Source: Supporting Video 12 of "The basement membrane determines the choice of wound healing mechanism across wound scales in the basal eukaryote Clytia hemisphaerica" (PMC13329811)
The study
The authors make wounds of several sizes and types in the single layer of large, flat epithelial cells (about 50 µm across) on top of the bell of live, transparent Clytia medusae, and film how the cells respond. A basement membrane lies under this cell layer.

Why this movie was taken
It is an example of a wound between cells where the basement membrane in the gap is damaged, to compare with wounds where it is intact. The caption says the edge of the basement membrane can be seen at the lower right of the wound. Small wounds were made by scratching or by gentle pressure; which was used here is not stated. No inhibitor is mentioned. Single-panel DIC (transmitted light) view, with no fluorescent marker, so actin and myosin are not labelled. One image every 11 s, played at 7 frames per second; no clock is printed, and the time since wounding at the first frame is not given. Scale bar 50 µm.

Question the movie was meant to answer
How do the cells around a gap behave when the basement membrane beneath it is damaged?

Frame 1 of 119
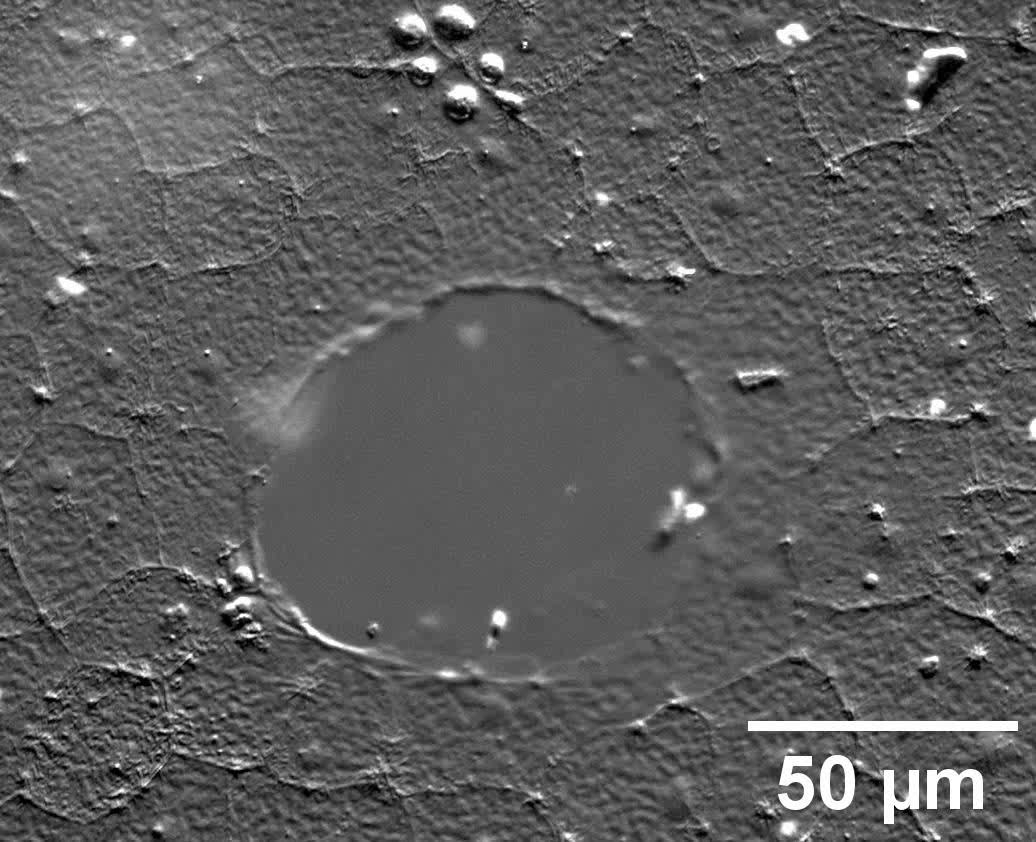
The upper surface of the Clytia bell is covered by one layer of broad, very thin epithelial cells, joined edge to edge and attached to a basement membrane, with the mesoglea, a watery extracellular matrix, beneath. In the intact sheet, junctions hold neighbours together and the basement membrane gives each cell a surface to grip; the thin, wavy ridges between cells are those boundaries, seen here by refractive contrast alone.

Earlier work on Clytia found that such gaps close by two means: cells at the margin extend lamellipodia and crawl over the matrix, and a contractile actomyosin cable can draw the margin in like a purse string. Crawling needs a substrate, so a damaged basement membrane tests what marginal cells do when their footing is missing.

The sheet is now open across a gap roughly 85 by 70 µm, more than one cell wide. Its smooth, rounded margin suggests the edge is under tension, probably from recoil or a cable, though one frame cannot separate these. No broad lamellipodia are evident. The floor lacks the cells' granular texture, and the margin is poorly defined at the lower right, where the caption places the basement membrane edge. Surrounding cells remain joined and flat.

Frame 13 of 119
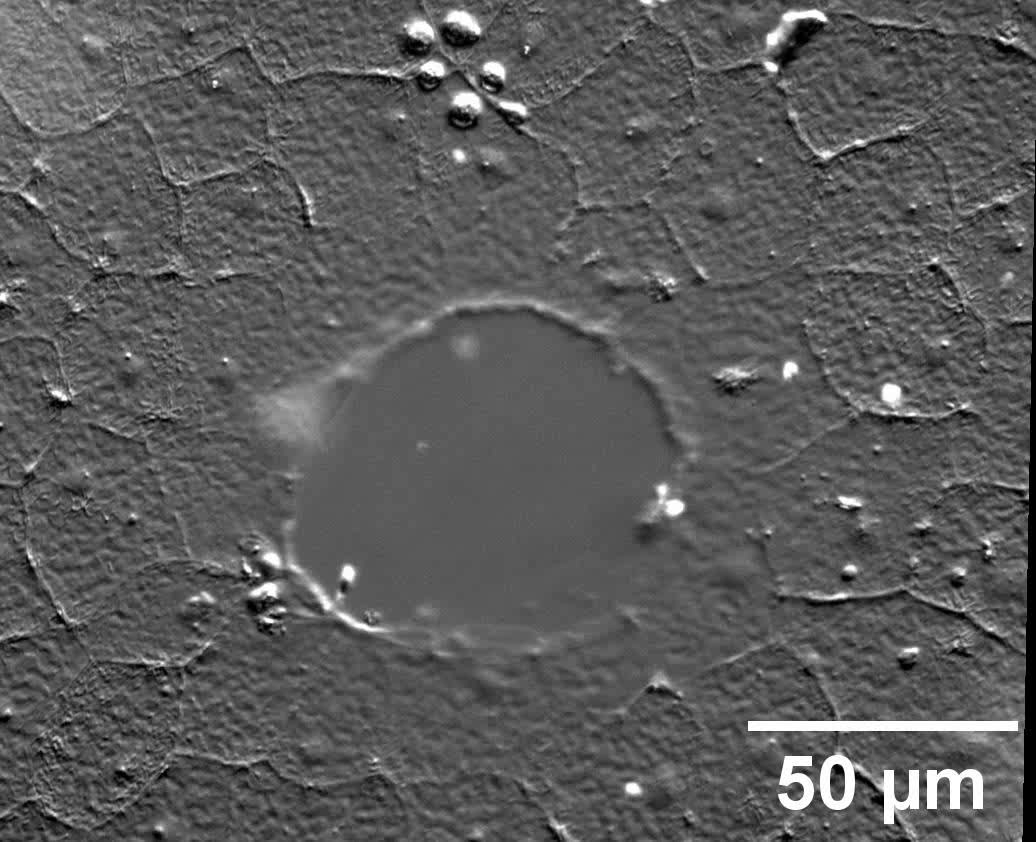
The marginal cells are closing the gap quickly without visibly crawling: in about 2 min it narrows from roughly 86 by 73 µm to 73 by 65 µm, losing about a quarter of its area. The margin advances steadily and stays smooth and rounded, with no broad lamellipodia, as expected if tension along the edge pulls it in.

Cells behind the margin move too. On both flanks, cell corners well back from the edge shift about 3–5 µm toward the gap while the margin itself moves about 7 µm, so junctions are passing the pull back through the sheet, and the neighbours are drawn in together. This favours a contractile actomyosin cable, though actin and myosin are unlabelled, and relaxation of the stretched sheet or underlying matrix could add to it.

At the lower right, a faint straight line lies inside the gap, about 12 µm ahead of the cells, and is clearest about a minute in. It stays almost still while the cell margin behind it gains about 2 µm in under a minute. That suits a basement membrane edge with a bare strip beside it, but it could be a thin cell margin, so crawling there cannot be excluded.

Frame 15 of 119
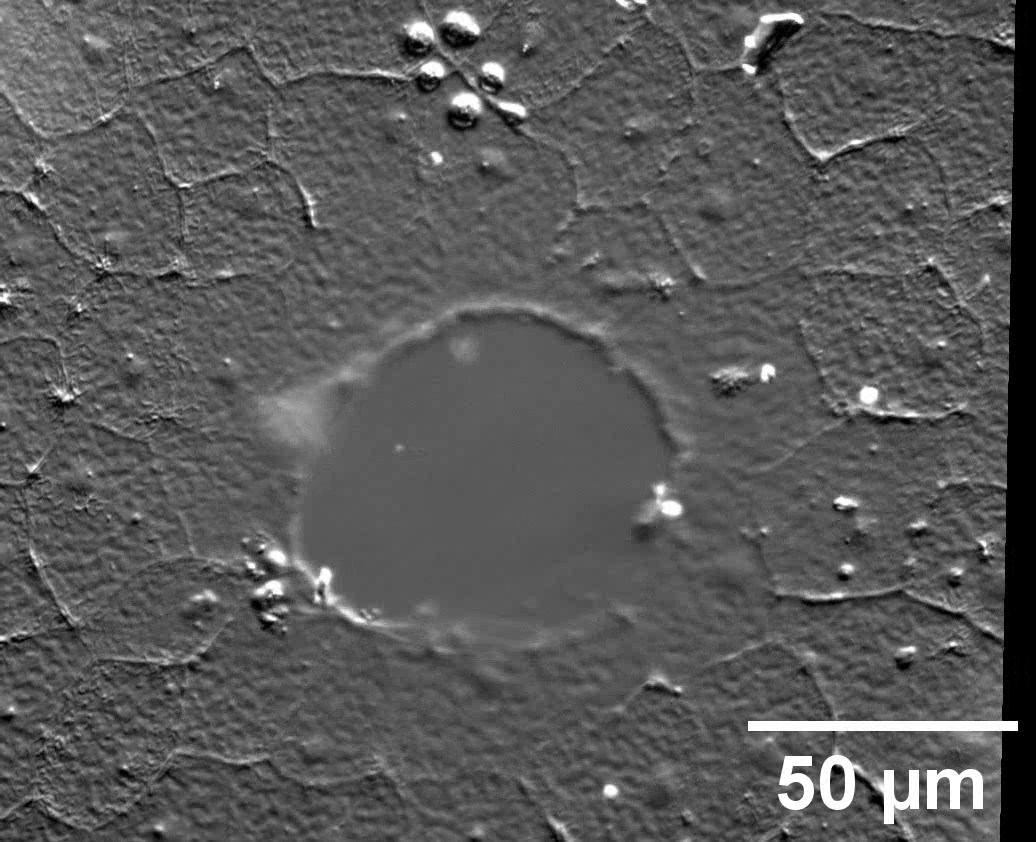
The marginal cells keep drawing the gap closed at about the same pace, with no sign of a switch to crawling. In 22 s the gap narrows by roughly 2 µm, and the margin moves in all round, by about 0.8–1.4 µm on its left, upper and right sides. The leading edge stays smooth, and no lamellipodium spreads ahead of it.

Cells on both flanks again shift inward, by about 0.5–0.7 µm, less than the fastest margin, so the sheet is still being pulled in as a connected whole. A tensioned edge, probably an actomyosin cable, fits this best, but passive relaxation of the sheet remains possible.

At the lower right, the faint line is too blurred to follow, so whether it is the basement membrane edge or a thin cell margin stays open. The bright specks that slide together past the tissue by about 4 µm are probably debris in the water or on the coverslip, not moving cells.

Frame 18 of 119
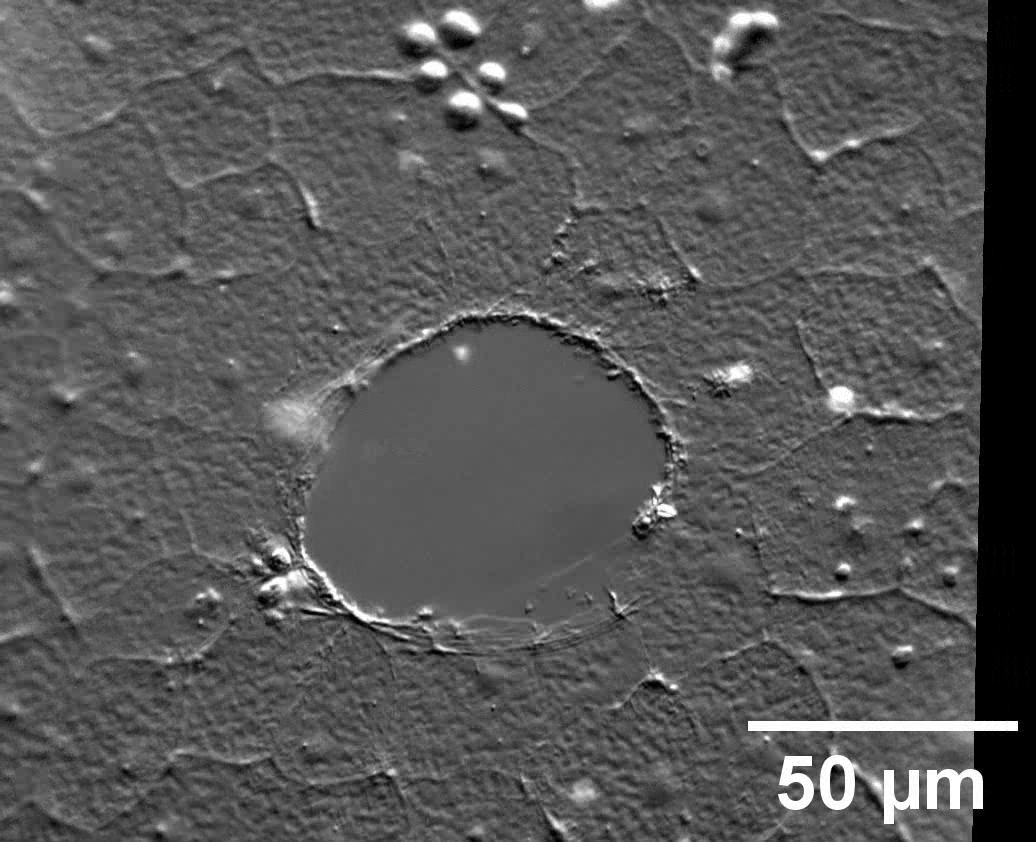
The marginal cells are still pulling a taut, rounded edge inward at about the earlier pace, with the gap now about 68 by 57 µm. Before the view is refocused, the margin advances by roughly 0.5–0.8 µm on most sides, and over the full 33 s the cells behind it follow by about 0.6–0.9 µm. The margin then sharpens while some cells farther away blur, so the edge lies at a different depth from parts of the sheet, probably because the tissue is bent around the hole.

In focus, the edge is finely beaded and creased, with short spikes but no broad lamellipodia; its earlier smoothness was partly blur. In other Clytia wounds that close by purse string, small finger-like projections line the margin (PMC5735930). Fine strands run along the lower margin and others radiate back into the sheet. They could be folds in cells pulled by a contracting edge, or bunched basement membrane.

At the lower right, a thin, straight line crosses inside the gap, about 8–10 µm ahead of the cell margin. This is probably the torn basement membrane edge, leaving a strip of membrane, dotted with small specks, that nearby cells could still grip.

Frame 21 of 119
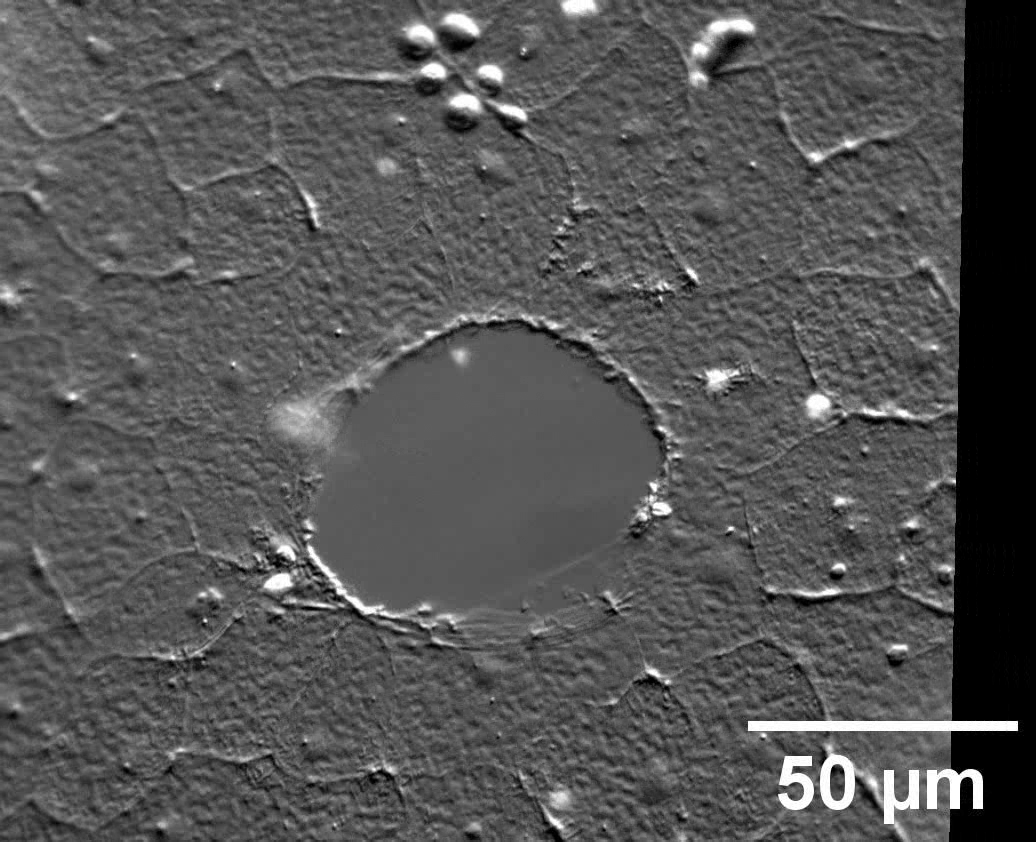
The marginal cells keep drawing the gap closed as a connected ring. In 33 s it narrows by about 2–2.5 µm, to roughly 66 by 55 µm, and focus is steadier now, so this is real closure, at about the earlier pace or slightly slower.

Cells on the right flank travel nearly as far as the margin in front of them: even 20 µm or more behind it they shift about 1 µm toward the gap, while the nearest left-flank cells shift about 0.7 µm and corners farther out barely move. Drift correction can skew how that motion is split between sides, but the flanks do come closer together. The sheet is therefore being carried inward, rather than marginal cells simply spreading forward, which fits a contracting edge, probably an actomyosin cable. Sheet or matrix relaxation is still not excluded.

The edge stays beaded and taut, without broad lamellipodia. At the lower right, the cells gain on the probable basement membrane edge: they move inward by 1 µm or more while the edge moves about 0.5 µm, so the strip between them narrows by roughly 1 µm, to about 7–9 µm. They may be sliding over the membrane or folding it.

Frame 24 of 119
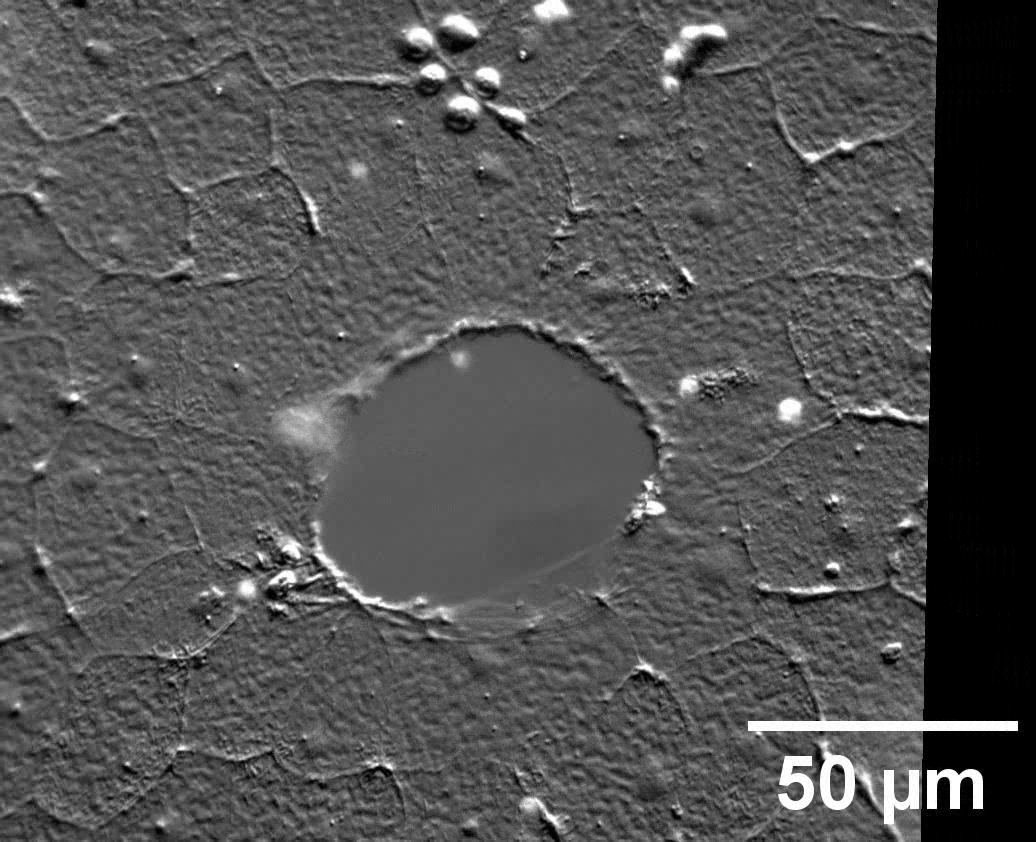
The marginal cells keep pulling the gap closed at about the same pace, taking it in 33 s to roughly 63 by 52 µm with no pause and no switch to crawling. The edge stays rounded and finely beaded, and no broad lamellipodium appears.

The inward motion fades with distance. Cell boundaries nearest the gap on the left, right and lower sides shift about 1–1.5 µm toward it, close to the advance of the margin itself, while corners farther out on the left hardly move. The sheet is therefore probably stretching between a contracting edge and cells still anchored to intact basement membrane. The creases running back from the lower-left margin fit this radial pull, although they show better partly because a drifting particle has moved off them.

At the lower right, the probable basement membrane edge shifts inward by about 1 µm and the cells behind it by more, so the strip between them narrows to about 6–8 µm. Small specks on the strip have so far moved about as far as its edge, as if resting on membrane that is itself drawn in, while the cells catch up with them. Here the cell front is low and faint, without beads, so a small thin lamellipodium gripping the strip is possible.

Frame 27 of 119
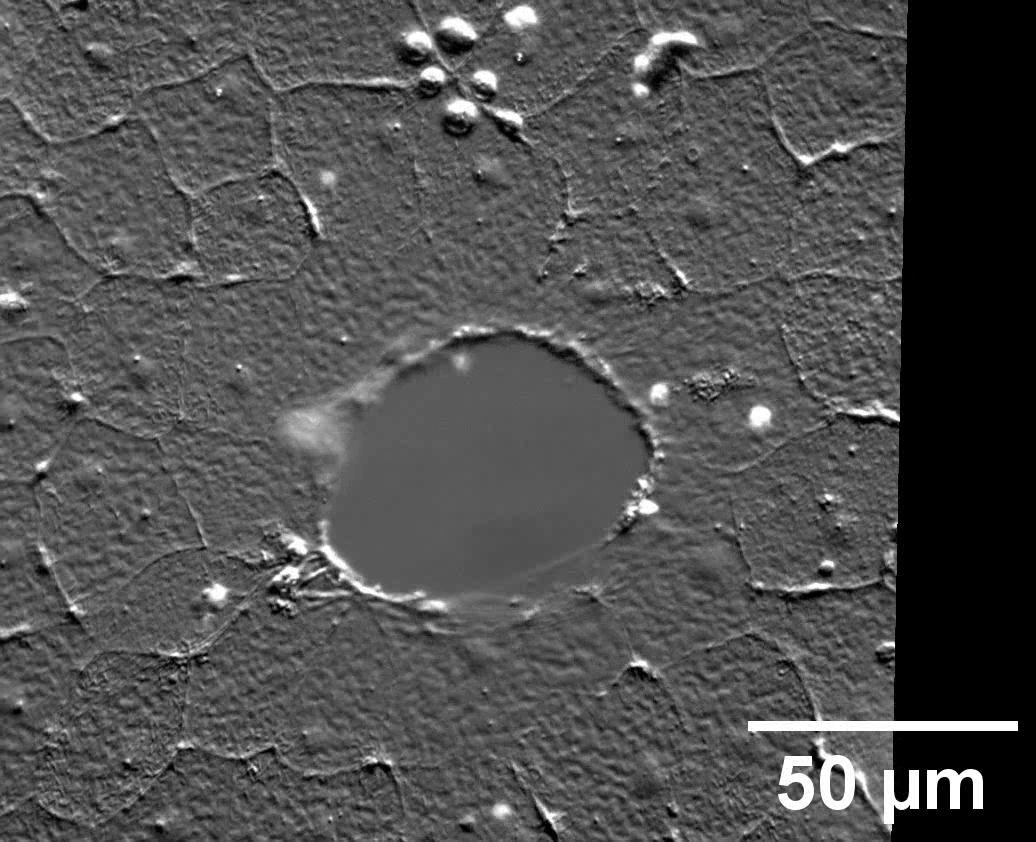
The marginal cells are still hauling the gap shut as one connected ring, which narrows in 33 s from about 63 by 52 µm to 61 by 50 µm, near the earlier pace. The lower-left margin advances fastest, by roughly 2 µm, and the right margin by about 1 µm.

The refractile clump on the right margin is useful here, because it travels inward with the edge and stays at its rim. A lamellipodium spreading past it would have left it behind, so there the existing edge is being displaced, with no new cell front visibly growing beyond it. The nearest junctions to the right and below follow by about 1–1.5 µm, so the pull still reaches the neighbours.

Creases persist behind the lower-left margin, and fine ripples run back from the right margin. Shortening of the rim, probably by an actomyosin cable, would gather the sheet this way. At the lower right, the probable basement membrane edge is still distinct, and the strip between it and the cells shrinks further, to about 5–7 µm. Next to the clump, the low, faint cell front has reached that edge, so local crawling on the strip remains possible.

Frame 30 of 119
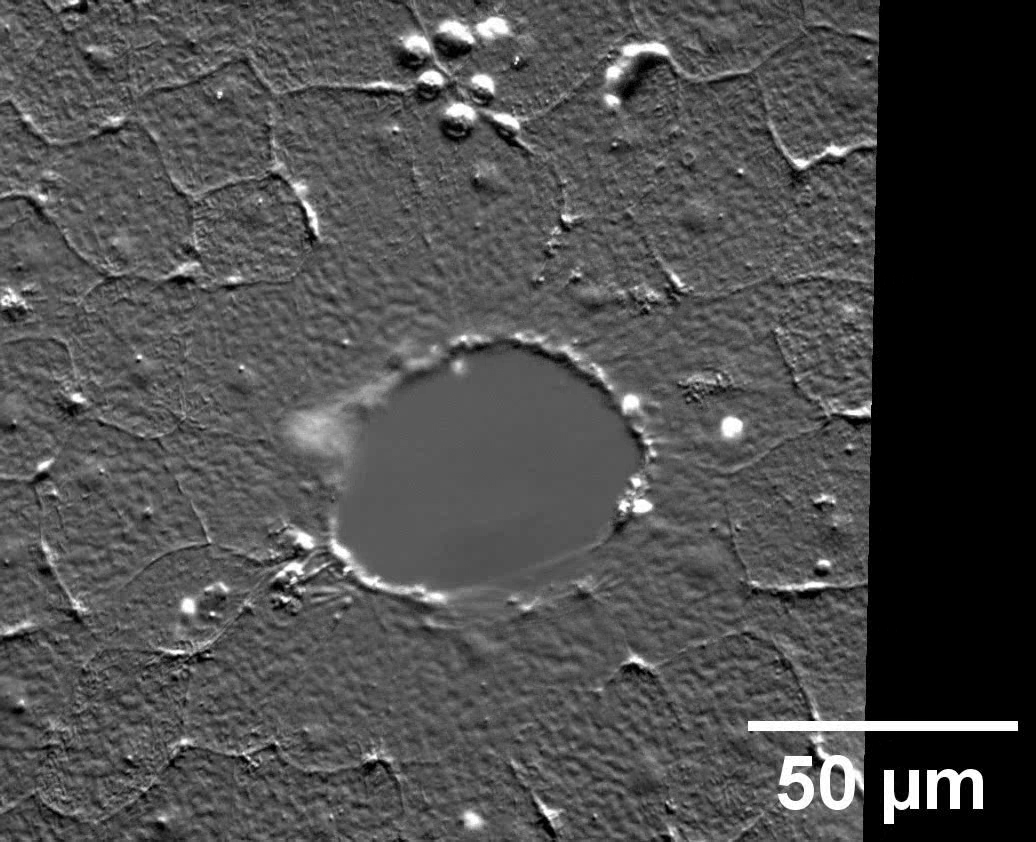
The marginal cells are moving inward as whole cells rather than spreading a thin front around most of the gap. In 33 s the gap shrinks from about 61 by 50 µm to 59 by 47 µm, close to the earlier pace, with the upper margin now advancing alongside the left and right ones, each by roughly 1–2 µm.

A granular cluster inside the cell behind the right margin, probably organelles, shows this best: it shifts about 1–1.5 µm toward the gap and keeps nearly the same distance from the edge. A crawling lamellipodium would have lengthened that distance. Junctions above and below the gap also follow by about 1 µm, while those far to the upper left hardly move. Fine ripples still radiate from the upper-right margin, consistent with a shortening rim, probably an actomyosin cable, though sheet relaxation could contribute.

At the lower right, the cells keep gaining on the probable basement membrane edge, and the strip narrows to about 4–6.5 µm. Where they have reached it, beside the clump, that end of the edge begins to curve with the rim, as if the membrane is now being pulled along with the cells.

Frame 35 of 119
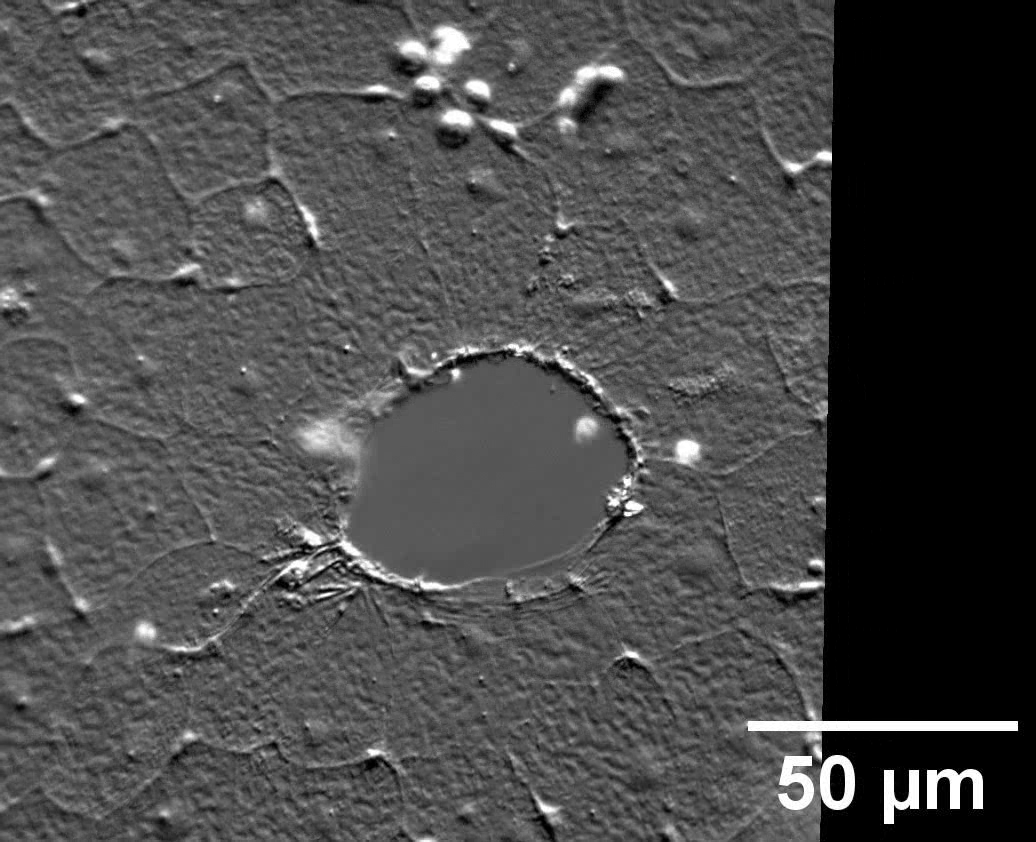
The marginal cells keep pulling the gap shut as a ring, taking it in 55 s from about 59 by 47 µm to roughly 54 by 43 µm, with no clear pause or acceleration. The right and left margins each move in by about 2 µm. Nearby junctions follow by 1–2 µm, and the granular cluster behind the right margin still moves with the edge, so whole cells continue to be drawn in.

Refocusing partway through makes the rim sharper and reveals more of its structure. Creases converge on the lower-left margin, and fine strands run parallel to the lower edge. They fit a rim that is shortening and gathering the sheet, probably by actomyosin, but bunched basement membrane could look the same.

At the lower right, the thin line, probably the basement membrane edge, stands only about 3–5 µm inside the beaded margin, continuing a narrowing that was under way before the refocus. The line now curves with the rim where cells have reached it, and no lamellipodium is distinguishable on the strip.

